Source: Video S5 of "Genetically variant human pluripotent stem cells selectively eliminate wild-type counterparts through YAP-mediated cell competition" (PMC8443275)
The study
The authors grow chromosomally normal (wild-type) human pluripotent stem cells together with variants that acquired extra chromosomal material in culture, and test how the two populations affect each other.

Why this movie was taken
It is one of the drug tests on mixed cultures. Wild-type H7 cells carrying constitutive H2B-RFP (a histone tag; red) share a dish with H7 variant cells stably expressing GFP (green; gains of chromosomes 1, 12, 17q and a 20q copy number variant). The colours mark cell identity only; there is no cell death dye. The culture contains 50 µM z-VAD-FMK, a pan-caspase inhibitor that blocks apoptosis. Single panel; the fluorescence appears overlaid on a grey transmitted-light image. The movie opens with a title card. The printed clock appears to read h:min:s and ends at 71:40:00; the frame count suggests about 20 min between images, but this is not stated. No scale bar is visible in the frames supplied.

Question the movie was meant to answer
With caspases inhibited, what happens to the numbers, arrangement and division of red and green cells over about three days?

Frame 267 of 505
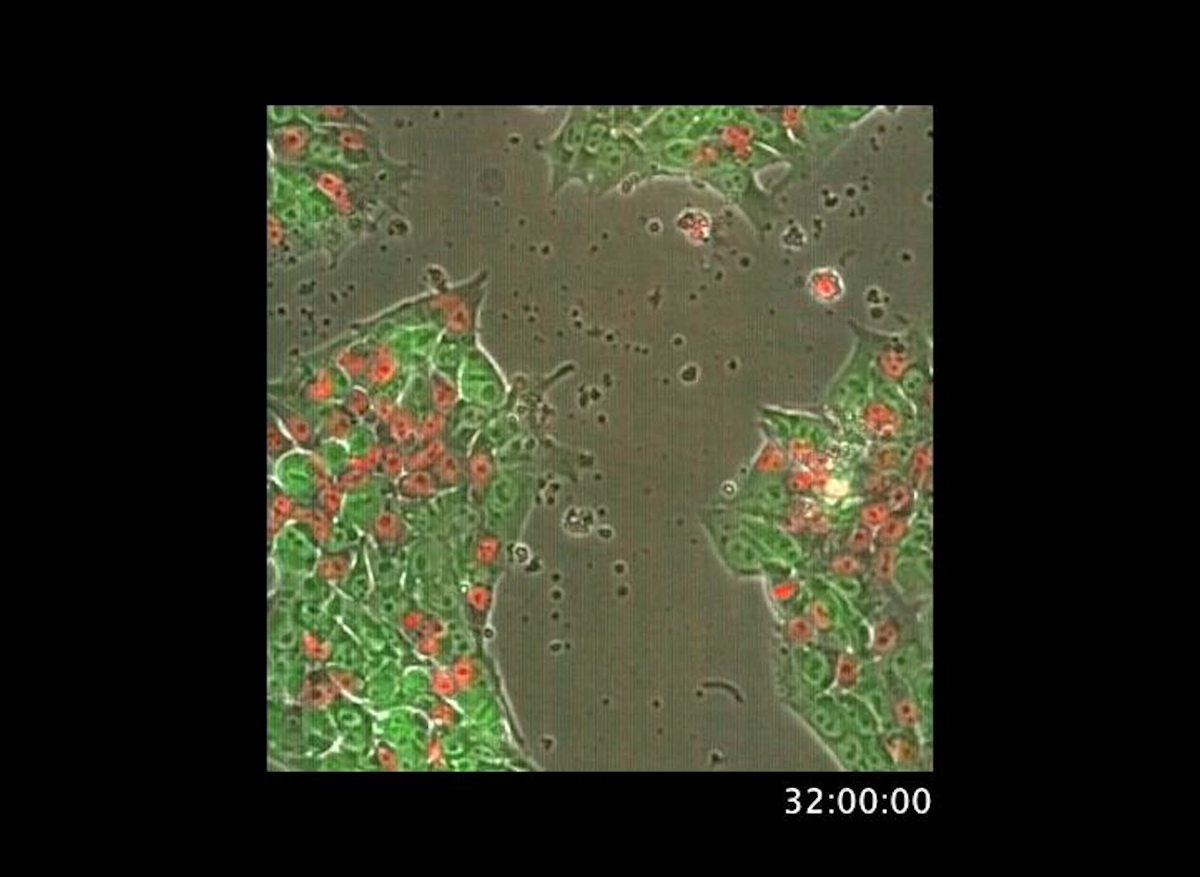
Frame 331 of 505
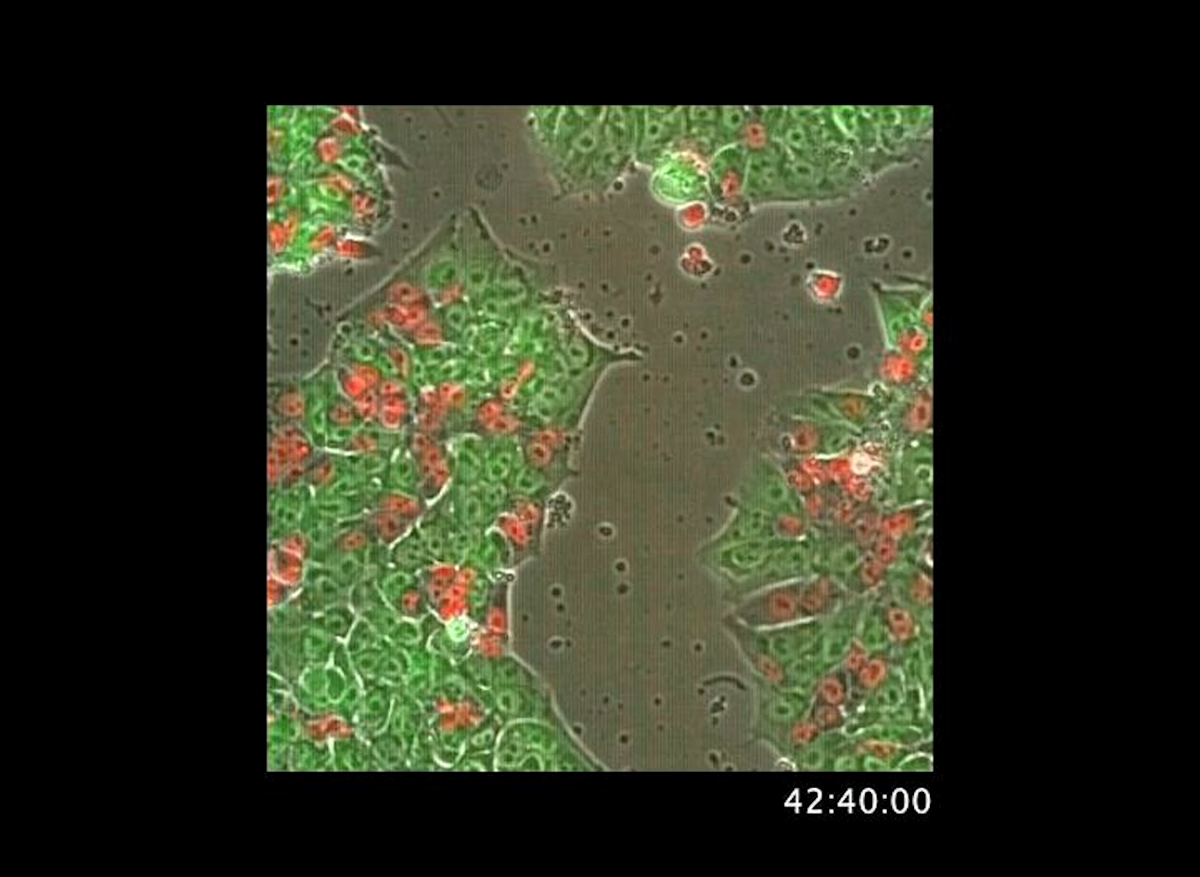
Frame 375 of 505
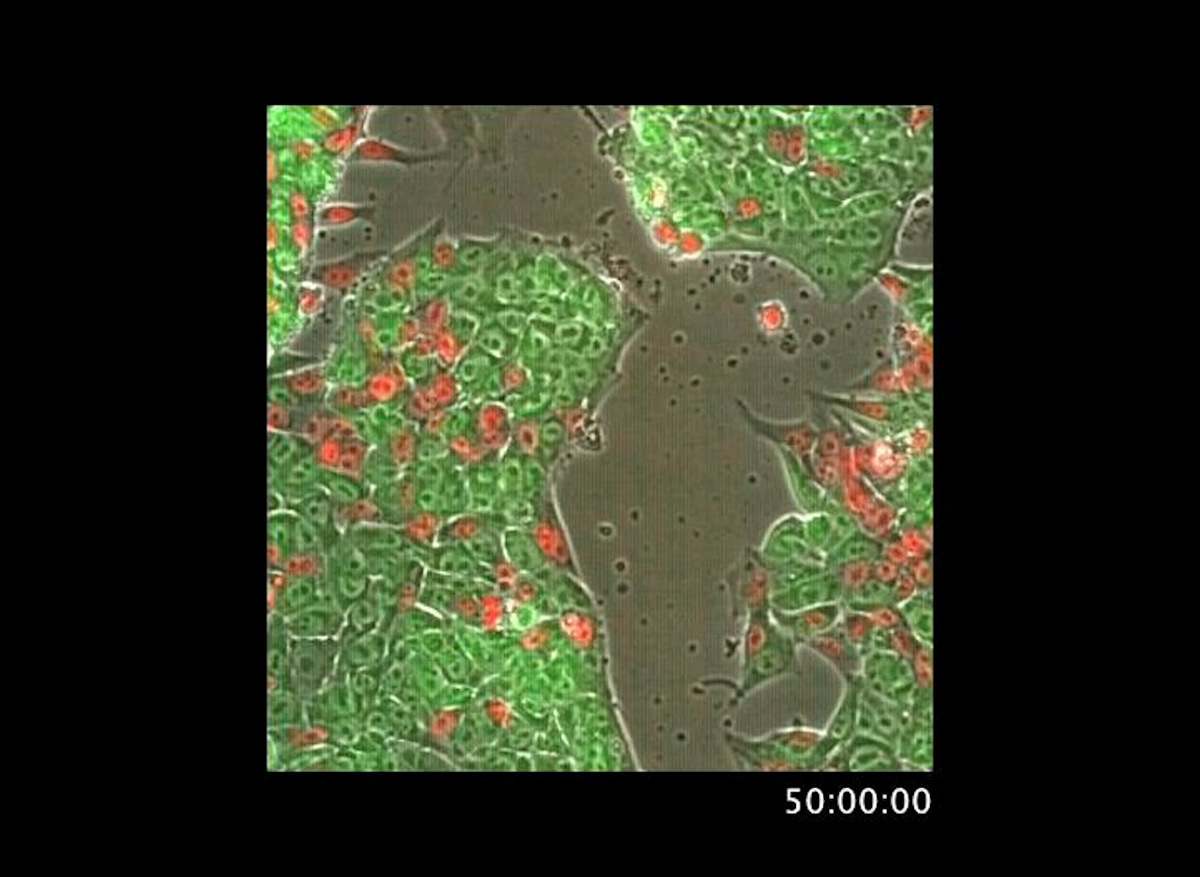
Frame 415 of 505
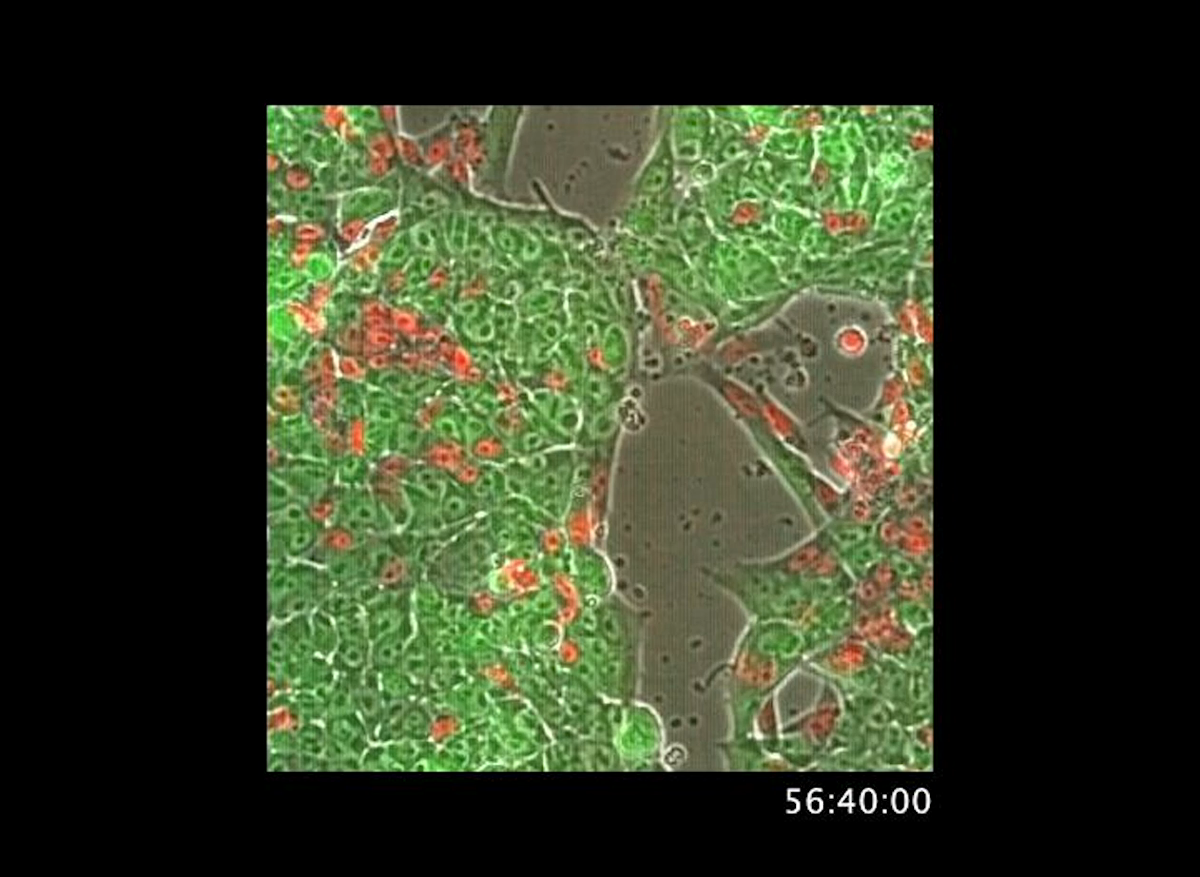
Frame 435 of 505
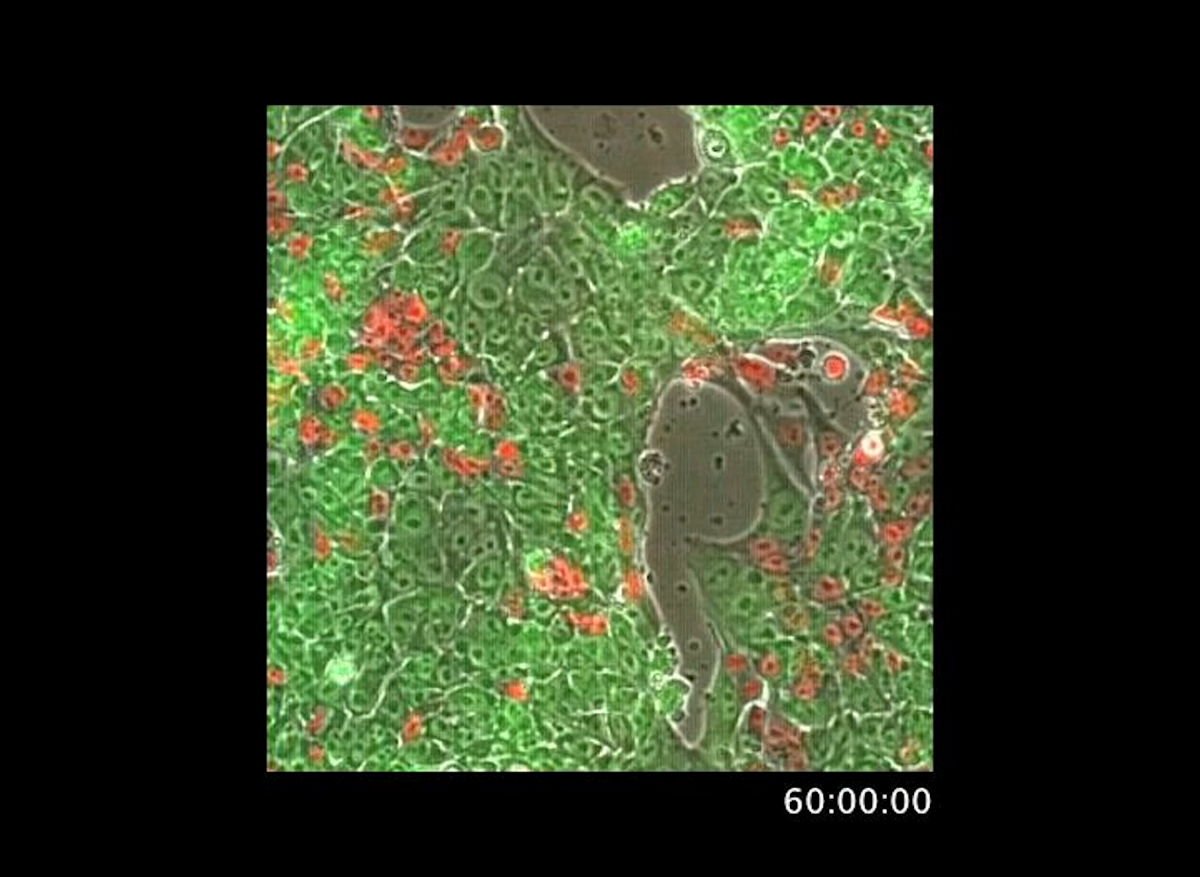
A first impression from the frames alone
A wild-type nucleus sits inside a rounded variant cell for about three hours: possible cell-in-cell event with caspases blocked. Seen: near 45:10 a compact H2B-RFP nucleus is ringed by a complete, refractile, GFP-bearing rim. The notes follow it from about 43:20 to 46:20, and briefer rings recur. Established: entosis and engulfment of neighbours occur in epithelial cells, and engulfed cells can die without caspases. Inference: variants may take up wild-type neighbours, a removal route z-VAD would not block and might expose. Plain overlap in a projected image remains possible. The later ring, from which the nucleus emerged, favours overlap or transient enclosure.

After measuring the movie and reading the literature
Normal stem cell apparently enclosed by variant neighbour
With apoptosis blocked, one rounded normal stem cell looks for one or two images as if it sits inside a rounded green variant cell, but this flat-image movie cannot tell being inside from sitting on top.

The test that would settle this, optical sections with membrane markers, cannot be done on this movie. What follows is a judgement on flat images.

When normal and chromosomally variant human pluripotent stem cells share a dish, the variants crowd out the normal cells, which usually die by apoptosis. Here apoptosis is blocked. The first reader saw a normal (red) nucleus apparently inside a variant (green) cell and named three places.

One of three holds up in part. At the right edge a normal cell rounds up at about frame 333 and stays round for about 3.5 hours, until the image edge cuts it off (10 minutes per image). At frame 346 the green cell is round too, and the red nucleus lies near its centre, with green in seven of eight sectors. A free rounded normal cell in the same image has no green (0 of 8), so the ring is not colour bleed. But the ball-in-ball view lasts one or two images, and green is one-sided at 344 and 345 (4 and 3 of 8 sectors). The second place, near 47:30, scored green in 8 of 8 sectors, yet the nucleus ended outside the green cell. The third, 58:20, showed nothing. A further candidate at the left edge lasted about 5.5 hours, frames 174 to 207, with concentric green rings by eye at 189; its origin and end are unclear.

Enclosure is my best guess for the index event, at about 45%, barely ahead of a rounded cell sitting on or wedged in the layer, about 40%. A red cell with a halo and green all round is common: 312 of 10,576 sampled red blobs, and the untreated culture is full of shiny red cells over green. Long duration and shared movement fit both readings. Only the concentric outline favours enclosure. Ordinary division is unlikely: one example rounded for about 40 minutes and divided. Whether the inner cell was alive, how it got there, and what became of it were not seen. Nothing here links the event to z-VAD or to loss of normal cells; no matched comparison was possible.

The source paper does not mention this in the passages found. Figure S7, the z-VAD figure, shows ratios and lineage trees without mode of death; Figure 3A, without drug, shows gaps in the variant sheet near apoptotic fragments. The nearest opened paper shows hours-long, reversible trapping of live cancer cells inside RPE1 cells. All that would be new is the setting.

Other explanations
1. Rounded wild-type cell on top of, or wedged into, the variant layer: about 40%. For: Video 1 has many refractile red cells over green; the survey above; the 47:30 exit; a cell stuck on top would also travel with its support and last for hours. Against: near-central position inside one round green outline at 346.

2. Wild-type mitotic rounding: about 5%. A clear example, frames 261-264, lasts about 40 min then divides; the index case lasts about five times longer with no division seen. Mitotic arrest not excluded. The extra left-edge candidate follows a ringed red cell at 169-171 that may be mitotic.

3. Fusion or double-labelled cell: about 5%. Against: inner round boundary in the phase image; centre GFP of -5 to -2 at 343, 345 (-6) and 347; at 346 it is 13, uncorrected for red bleed.

4. Uptake of a dead or dying cell: about 5% as a separate case; viability is unmarked and z-VAD would suppress fragmentation.

5. Colour bleed or halo artefact: under 1% (detached cell, 0 of 8 sectors).

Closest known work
PMC8885815 (opened), the nearest: live MDA-MB-231 H2B-mCherry cells are trapped in RPE1 cells and released within hours, ROCK-dependent, shown by confocal. Same: two-colour co-culture, H2B-marked inner cell, hours-long reversible state. Differs: cell types, proof of enclosure, no caspase block. Left as new here: only the setting (wild-type against variant human pluripotent cells, z-VAD), and only if enclosure is real.

PMC5101832 (passages read): mouse embryonic stem cells invade mesenchymal stem cells by entosis; differs in species and host.

PMC8443275 (source; passages read): same movie, enclosure not mentioned in the passages found.

Abstract only, not opened: PMC5505699 (mitosis-driven entosis, adherent cells), PMC5624876 (entosis stages in A431 and MCF7), PMC9816111 (entosis-like structures in Pals1 mutants), PMC8085119 (mouse blastocyst cells clear apoptotic neighbours).

Searches found no paper on entosis between human pluripotent cells; they cover open titles and abstracts only.

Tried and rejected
A first radial profile at 346 was centred wrongly (885,325) and discarded for a check. The automatic search (every third frame) recovered the index event at 338, 341, 347 and 353 only among 312 hits, most of the displayed ones crowded or overlying cells, so no incidence is claimed. Frame 263 rejected as wild-type mitosis. 47:30 rejected as lasting enclosure. 58:20 not confirmed. The left-edge sector counts do not separate inside from on top. No frequency comparison with Video 1: different field size, density and display scaling. The call budget is spent, so no further control could be run.

